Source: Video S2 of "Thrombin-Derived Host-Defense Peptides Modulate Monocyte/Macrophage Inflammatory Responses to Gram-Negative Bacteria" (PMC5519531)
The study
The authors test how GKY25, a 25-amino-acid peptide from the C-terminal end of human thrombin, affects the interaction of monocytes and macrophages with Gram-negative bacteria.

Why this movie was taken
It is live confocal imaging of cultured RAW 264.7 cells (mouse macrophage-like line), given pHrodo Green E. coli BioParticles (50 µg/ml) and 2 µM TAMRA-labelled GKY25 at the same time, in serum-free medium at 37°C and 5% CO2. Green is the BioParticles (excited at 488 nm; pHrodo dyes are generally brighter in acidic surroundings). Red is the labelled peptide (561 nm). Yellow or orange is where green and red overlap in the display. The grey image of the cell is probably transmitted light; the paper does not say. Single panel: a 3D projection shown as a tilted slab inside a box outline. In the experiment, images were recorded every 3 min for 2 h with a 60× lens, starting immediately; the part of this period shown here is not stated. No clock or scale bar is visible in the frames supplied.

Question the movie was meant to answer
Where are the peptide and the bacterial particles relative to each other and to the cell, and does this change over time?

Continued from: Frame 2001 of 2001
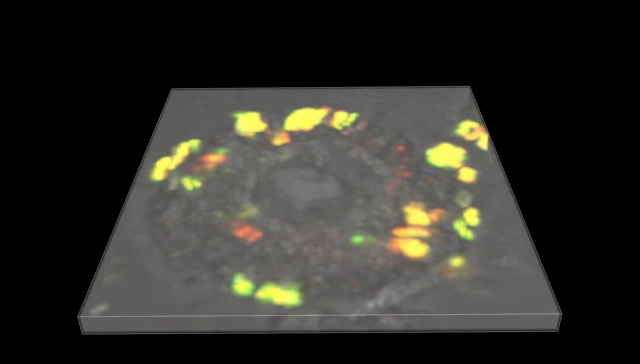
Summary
Macrophages bind bacteria through surface receptors, engulf them by actin remodelling and acidify the resulting phagosomes. GKY25 binds LPS and, in labelled form, also monocytes (PMC3521733), so peptide could enter the cell with bacteria or on its own.

The movie steps every 50 frames, giving 41 recordings; times assume 3 min between them. At 0 min the macrophage lay beside one free particle carrying some TAMRA-GKY25. By about 6 min a two-label clump lay at its fringed end. From about 15 min arriving bacteria carried more peptide, and by about 18 to 24 min peptide-only patches marked the cell. A large aggregate settled on the flank at about 30 min. From about 42 min a lasting two-label cluster lay within the cell's outline, so uptake is probable, though no phagocytic cup was seen.

The cell spread mostly within the first 30 min or so. Later its cargo repeatedly condensed, split and regrouped, probably through vesicle traffic, although focus shifts contributed. At about 120 min, two-label aggregates still lined the edge while cargo of varied composition lay within the outline.

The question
The movie answers this partly. Outside and along the macrophage's edge, peptide and bacteria overlap from start to end (frames 1, 121, 1001, 2001). Loading is uneven and low at first, then roughly matches pHrodo. Overlap at this resolution does not prove binding.

The distribution changes. Both labels go from only outside the cell (frames 1, 121) to also within its outline (1001, 1601, 2001). There, many bodies show two to four times more peptide than pHrodo signal, against about equal signals at the margin, and a few pHrodo-dominated spots appear. The association is probably partly lost or altered inside. The tilted projection cannot exclude cargo above or below the cell, margin aggregates partly saturate the display, and pHrodo visible outside is no proof of acidification.

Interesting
1. Peptide-dominated bodies persist within the outline (frames 1601, 2001), although acidification should favour pHrodo. A second movie of several cells from this study shows the same, so the pattern is fairly secure. There, clumps beside the cells also lose pHrodo relative to peptide, but less, so quenching by TAMRA or bleaching may add to separate peptide endocytosis or digestion of bacteria. Test with single-label controls, a pH-insensitive bacterial label, and dextran and lysosome markers.

2. Large two-label aggregates stay at the margin for many recordings without visible cups (frames 1001, 1601, 2001). They may be too large to engulf whole. Peptide-driven clumping is doubtful: GKY25 did not aggregate live E. coli elsewhere (PMC7076200), and the second movie has large clumps from its first time point. Test with no-peptide and scrambled-peptide controls, inside–outside staining and an actin reporter.

3. The macrophage spreads from a compact oval (frame 1) to a broader, less distinct shape (frame 401 onward), beginning before the grey image dims at about 18 min. This could reflect activation by bacteria, or ordinary flattening in serum-free medium. Confidence is moderate for the spreading, low for its cause. Test by measuring membrane-labelled cell area with bacteria, peptide, both or neither.

